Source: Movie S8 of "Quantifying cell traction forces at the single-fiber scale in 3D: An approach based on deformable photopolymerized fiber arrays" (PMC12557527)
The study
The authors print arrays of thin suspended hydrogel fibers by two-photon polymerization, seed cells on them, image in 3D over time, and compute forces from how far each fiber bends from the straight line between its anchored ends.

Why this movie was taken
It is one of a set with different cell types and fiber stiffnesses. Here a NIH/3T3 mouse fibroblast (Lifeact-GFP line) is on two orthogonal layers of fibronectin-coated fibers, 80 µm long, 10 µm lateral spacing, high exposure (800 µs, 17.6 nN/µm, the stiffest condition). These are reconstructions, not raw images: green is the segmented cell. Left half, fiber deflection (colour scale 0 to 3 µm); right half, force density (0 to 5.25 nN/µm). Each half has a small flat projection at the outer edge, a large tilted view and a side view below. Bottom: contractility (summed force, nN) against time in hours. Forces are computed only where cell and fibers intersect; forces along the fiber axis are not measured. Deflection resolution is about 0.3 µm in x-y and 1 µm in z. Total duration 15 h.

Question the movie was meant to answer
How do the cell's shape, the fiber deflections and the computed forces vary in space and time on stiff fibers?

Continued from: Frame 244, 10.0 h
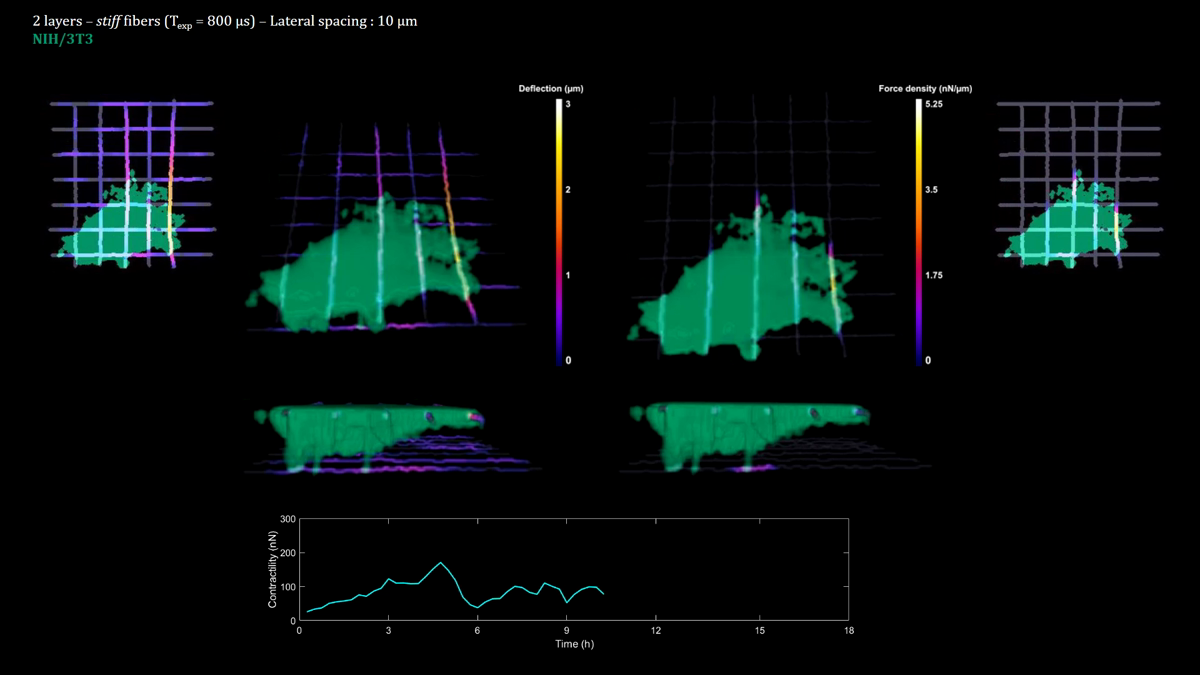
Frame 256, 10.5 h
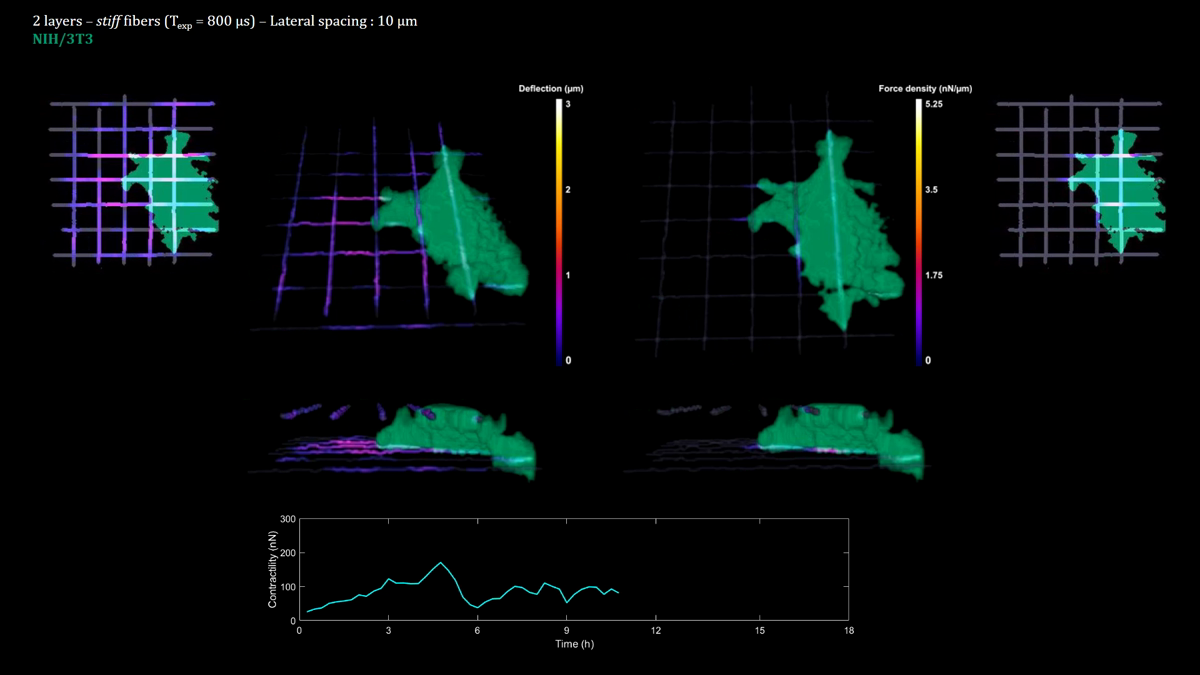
The fibroblast finishes crossing the upper fibers, then turns its long axis by about 90° and settles along the fifth, moving its grip down toward the lower layer. By 10.3 h its rear has left the first two upper fibers, scattering small pieces that may be membrane remnants or thinly connected retraction fibers, while a blunt arm passes the fifth fiber and drops onto a lower one. By 10.5 h the cell stretches about 50 µm along the fifth fiber and sends two arms back inward along lower fibers. Adhesion turnover and rear contraction, followed by actin-driven protrusion in several directions, would explain this.

Load follows the grip: the fifth fiber recoils as the fourth bends at 10.3 h, and by 10.5 h the fourth has relaxed while several lower fibers bend by 1 µm or more. Contractility only moves from about 80 to 90 nN and back, so tension is mostly redistributed between layers, although cell near the mapped boundary may pull unmeasured.

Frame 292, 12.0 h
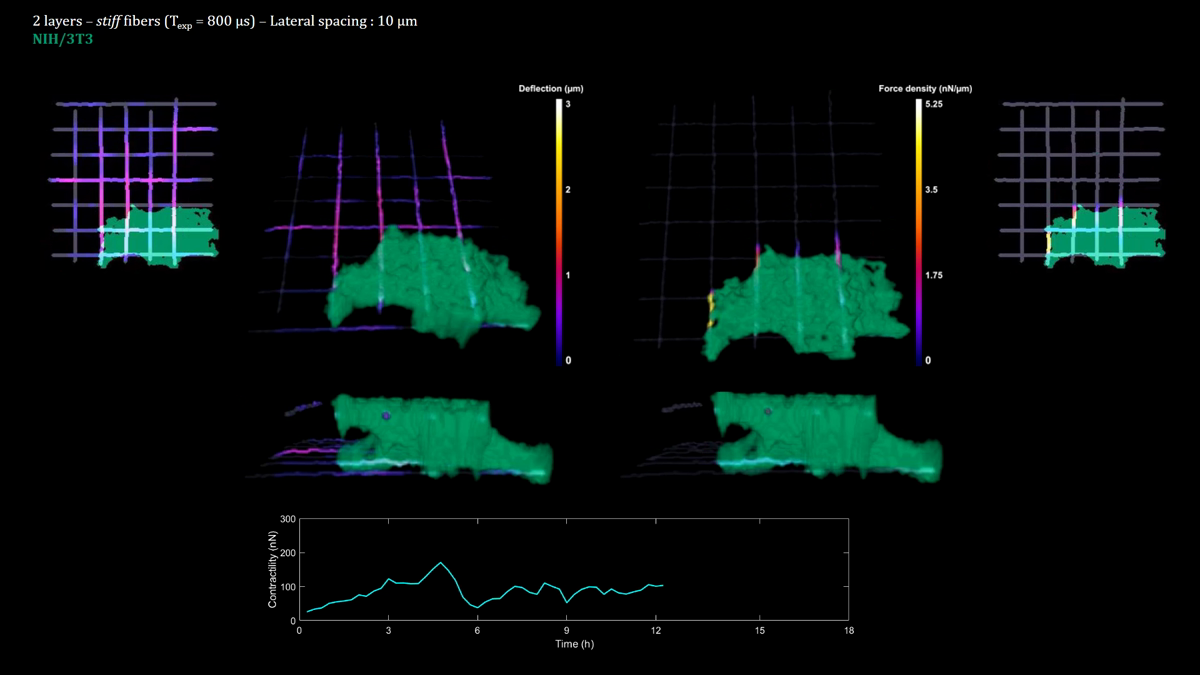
The fibroblast first reaches across the array, then abandons that arm and gathers at one end of the upper fibers. From 10.8 to 11.2 h an inward arm follows lower fibers as far as the first upper fiber. At 11.2 h a slender process also shoots roughly 30 µm along the fifth upper fiber, bending it beyond 2 µm. The body spreads behind this process by 11.5 h, while the inward arm thins, becomes a thread by 11.7 h and is gone by 12.0 h. Two protrusions probably competed, with actin and adhesions consolidating on one and the other pulled in.

By 12.0 h the cell forms a thick wall between the layers, about 50 µm along the last two lower fibers and crossing four upper ones. Its inner end forks, one foot per layer, with the highest force density where the upper foot grips the second fiber. Contractility rises from about 80 to just over 100 nN, probably because bridging turns more tension into measurable bending.

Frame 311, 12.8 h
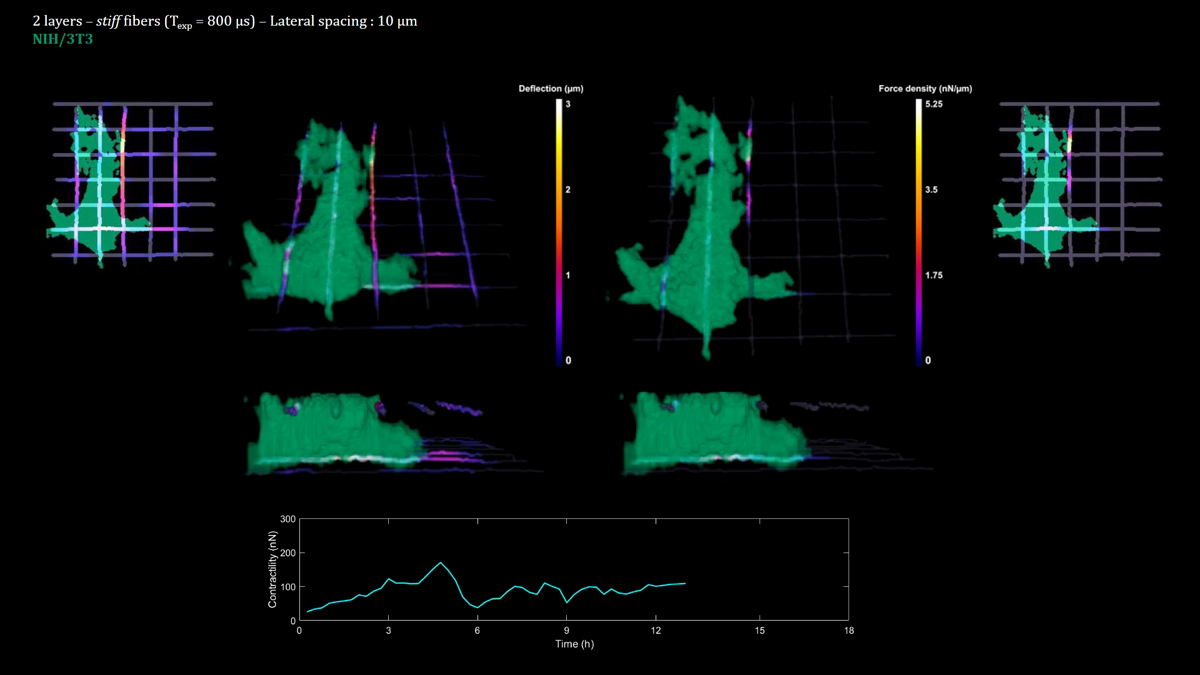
The fibroblast turns its long axis by about 90° again, leaving its wall across the upper fibers to run along the second one. The new front grows on the same fiber its upper foot had gripped hardest at 12.0 h: by 12.2 h a slender process extends 20–30 µm along it, and force density at that foot has fallen. The process then broadens into a triangular sheet by 12.5 h, as the old end lets go of the fifth fiber. By 12.8 h the cell spans the array over about 65 µm, keeping two side arms on one lower fiber. The loaded adhesion probably supported actin-driven extension, with rear detachment following.

The front spreads as a perforated sheet from the first to the third upper fiber, bending the third by over 2 µm. Load also concentrates on the lower fiber under the body. Contractility stays near 105–110 nN, so new contacts replace lost ones almost evenly, though pull along the new axis is unmeasured.

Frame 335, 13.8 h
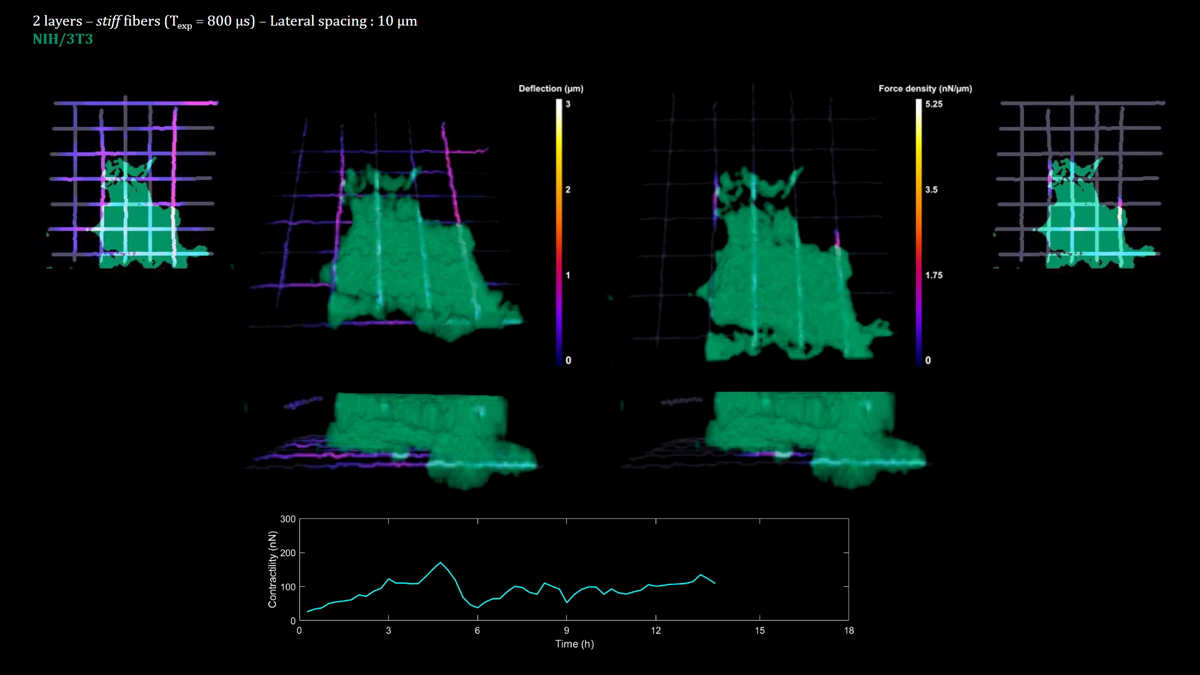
The fibroblast reverses direction along the upper fibers, gathering at its newer front and then carrying its body back to the end it had just left. By 13.1 h that old end and its side arms have pulled back about 30 µm, while a slender arm reaches the fourth upper fiber. By 13.3 h a new front has run back along the second and third fibers, joined to the body by a narrow waist. The bulk follows by 13.6 h, trailing a thin tail that is gone by 13.8 h. Actin-driven extension and new grip probably precede myosin-assisted rear release.

Contractility rises from about 110 to 135 nN as both ends hold, with a lower fiber bending over 2 µm beneath the new front, then returns to 110 nN as the tail releases. That fiber's nearly uniform displacement at 13.6 h, even beyond the cell, is suspect for an anchored beam and may reflect tracking error. By 13.8 h the cell spreads across the second to fifth upper fibers and bulges below the lower layer.

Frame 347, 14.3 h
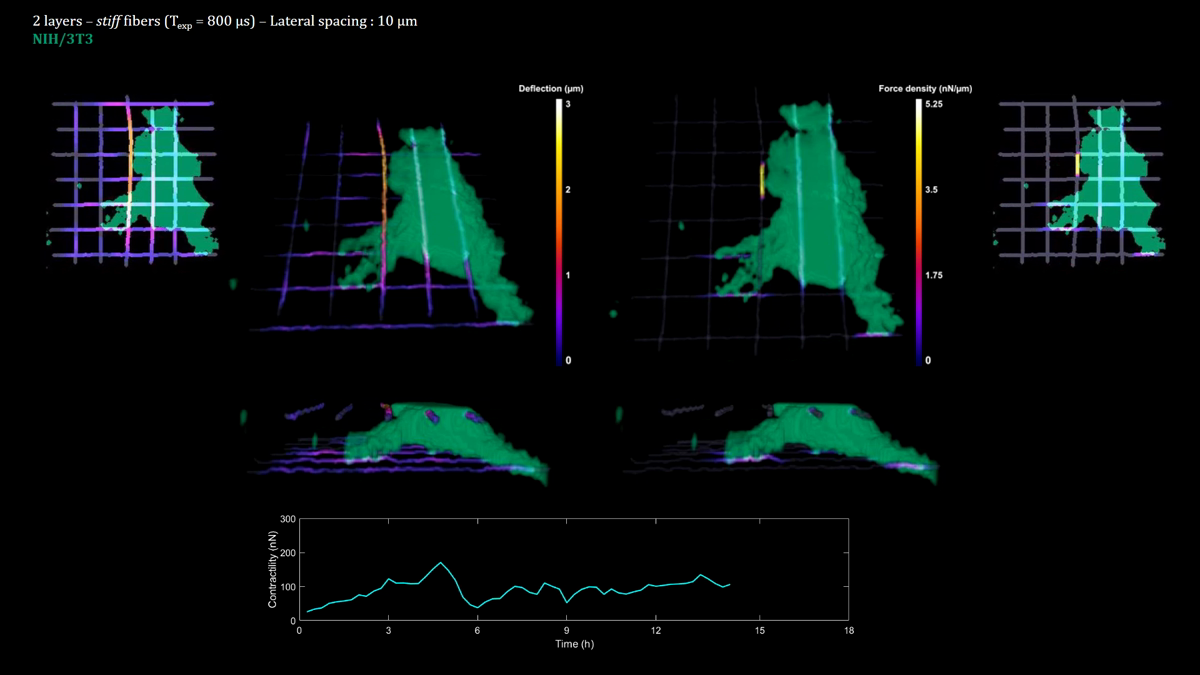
The fibroblast turns from a broad block into an arch, re-extending along the fourth and fifth upper fibers while planting feet on the lower layer. By 14.0 h it has left the second upper fiber, apart from a side arm dipping beneath it, and narrowed, with arms descending on both flanks. Its front then advances about 20 µm by 14.3 h as the upper part of its rear edge withdraws. One foot still holds the last lower fiber and another grips two lower fibers on the opposite side, keeping the cell about 60 µm long. Actin-driven extension and selective loss of rear adhesions probably explain this.

Load concentrates at the edge: the third upper fiber now bows toward the cell by more than 2 µm, with high force density beside a side bulge, and both feet bend their fibers. Contractility dips from about 110 to 100 nN, then recovers slightly, so the cell mostly redistributes measured force among fewer, peripheral contacts.

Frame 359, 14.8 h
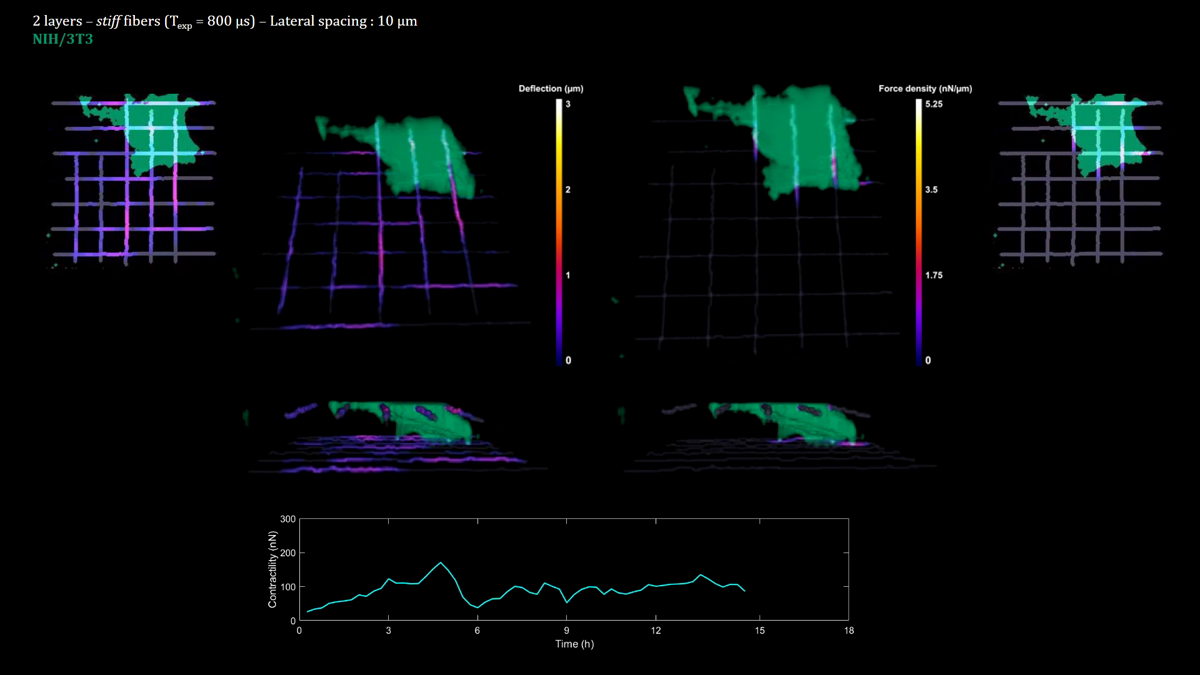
The fibroblast gives up its feet one after another and gathers at the front end of the fourth and fifth upper fibers. The foot on the last lower fiber is gone by 14.5 h, while the opposite one has thinned into a tail that still loads its lower fiber and the third upper fiber at moderate density. The strongest load on the third fiber lies elsewhere, beside a small bulge near the front end. By 14.8 h the tail has released, leaving a body about 30 µm across over the third to fifth upper fibers. A slender new arm reaches nearly 20 µm inward at upper-layer height, past the second upper fiber. Myosin-driven retraction and actin-driven repolarization probably overlap here.

Contractility holds near 105 nN while both the bulge and the tail grip, then falls to about 85 nN as the tail releases, the bulge's load drops and the third fiber partly recoils, so the tail alone need not explain the fall. The first two upper fibers are not traced where the arm passes, so its pull may be missed.

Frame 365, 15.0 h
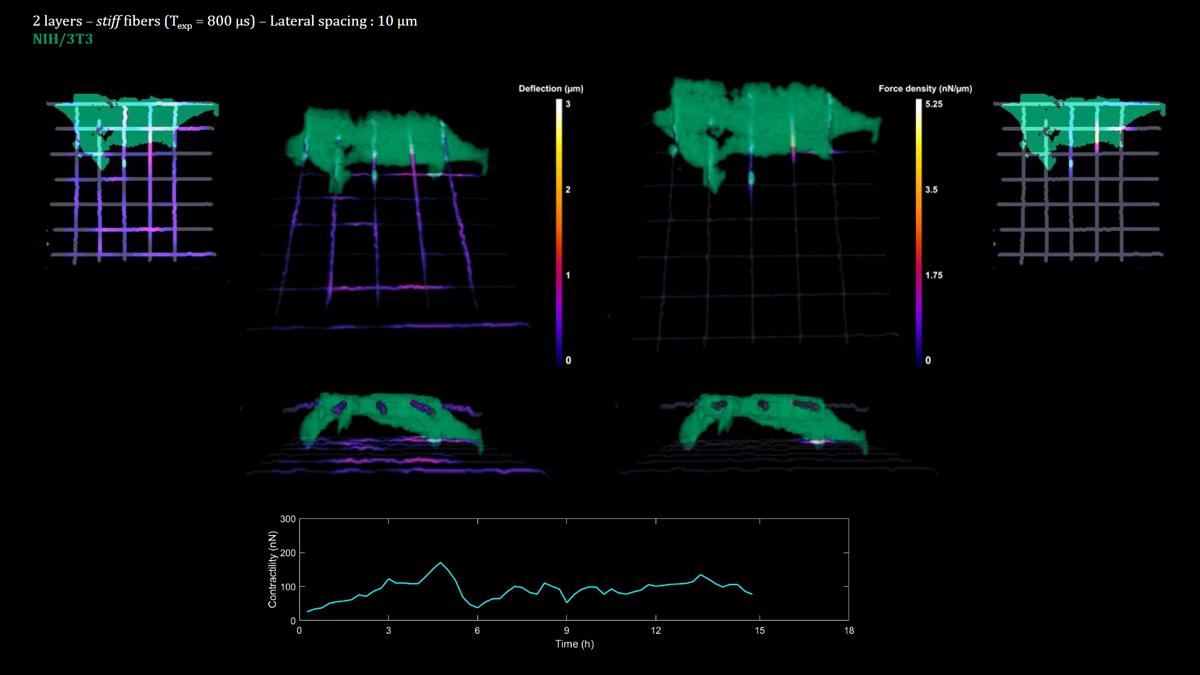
The fibroblast re-elongates across the upper fibers, at about 90° to the axis it had before it rounded up, spreading along the path of the arm it sent out at 14.8 h. That arm proves to be a true leading protrusion: by 15.0 h a broad body has filled in behind it, across all five upper fibers, while the rear edge has pulled back. The cell now arches over about 65 µm, with both ends sloping toward the lower layer and a short arm extending along the second upper fiber. Actin-driven broadening, new adhesions and myosin-assisted rear retraction probably act together. A small separate piece on the third fiber may be a remnant of the retreating edge, or joined by membrane too thin to see.

Load moves with the reshaping: the fifth fiber relaxes while force concentrates where the rear edge crosses the fourth and on a lower fiber beneath that side. Contractility slips from about 85 to just under 80 nN, so wider spreading again brings no extra measured force, although pull along the supporting fibers is unmeasured.

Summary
The fibroblast pulls on elastic fibers through adhesions, probably integrin contacts coupled to actomyosin, and sideways or vertical pull bends the fibers. It starts compact on an edge fiber (0 h), elongates along it within the first hour, then spreads onto the lower layer (3–4 h). Measured contractility rises from about 25 to 170 nN at 4.5 h (drawn at 4.75 h on the plot), when the cell is held between a long arm and a tail. It falls as the fiber under the arm relaxes, then as the tail releases and the cell turns onto the lower fibers, to about 40 nN near 6 h. The cell then keeps moving: it crosses back (6.8 h), turns or gathers repeatedly (7.3–10.5 h), bridges the layers (12 h), extends along an upper fiber (12.8 h), reverses (13.8 h) and finally arches across the upper layer (15 h). Fronts often advance before rears release, suggesting protrusion, grip and myosin-assisted retraction. After 6 h, contractility mostly fluctuates between 50 and 135 nN, ending just under 80 nN.

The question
Partly answered. Shape changes within 15–30 minutes, and load moves with it, concentrating on a few contacts: under the body (0 h), at the body's inner edge (6.0 h), at small side extensions (9.3 h), beside a sheet-like front (12.8 h) and at the rear edge (15.0 h). Stiff fibers mostly yield by about 1 µm under the cell, but a few bend by 2–3 µm, and several recoil after release. Contractility rises with the cell's footprint during early spreading (rank correlation about 0.9 to 4 h) but follows it only weakly after 6 h (about 0.3): the broad cell at 15.0 h registers less than at 12.8 h. Single NIH/3T3 cells in the companion movies on softer fibers plot overlapping ranges (roughly 75–190 nN after spreading on the softest, 40–125 nN on medium). One cell per condition, unmeasured axial pull, mapped boundaries and background deflection prevent assigning stiffness effects or separating myosin activity from geometry.

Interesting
1. The cell repeatedly turns by about 90° (5.5, 7.3, 10.5, 12.8, 15.0 h). Orthogonal tracks may compete for polarity. The turns are clear, the cause is a guess. Compare one- and two-layer arrays while imaging Rac activity and the centrosome.

2. Small loaded contacts sometimes precede a front: lower-fiber contacts at 2.5 h come before protrusions at 2.8 h, the third fiber is gripped at 9.3 h and covered by 9.8 h, and the upper foot loaded at 12.0 h leads to extension by 12.2 h. Loading may stabilize adhesions that support protrusion. Confidence is low, since the loaded tail at 14.5 h releases instead. Image paxillin or vinculin across many cells, and cut loaded fibers.

3. Contractility peaks while opposing ends hold (4.5 and 13.3 h) and begins to fall before the tail is gone: at 5.0 h it is already near 120 nN with the edge fiber still strongly bent. Stretching across anchors may raise tension, or merely make it measurable, and tail release may follow lost grip elsewhere rather than cause the fall. This rests on two events. Cut tails by laser while imaging a myosin-activity reporter, and test myosin inhibition.

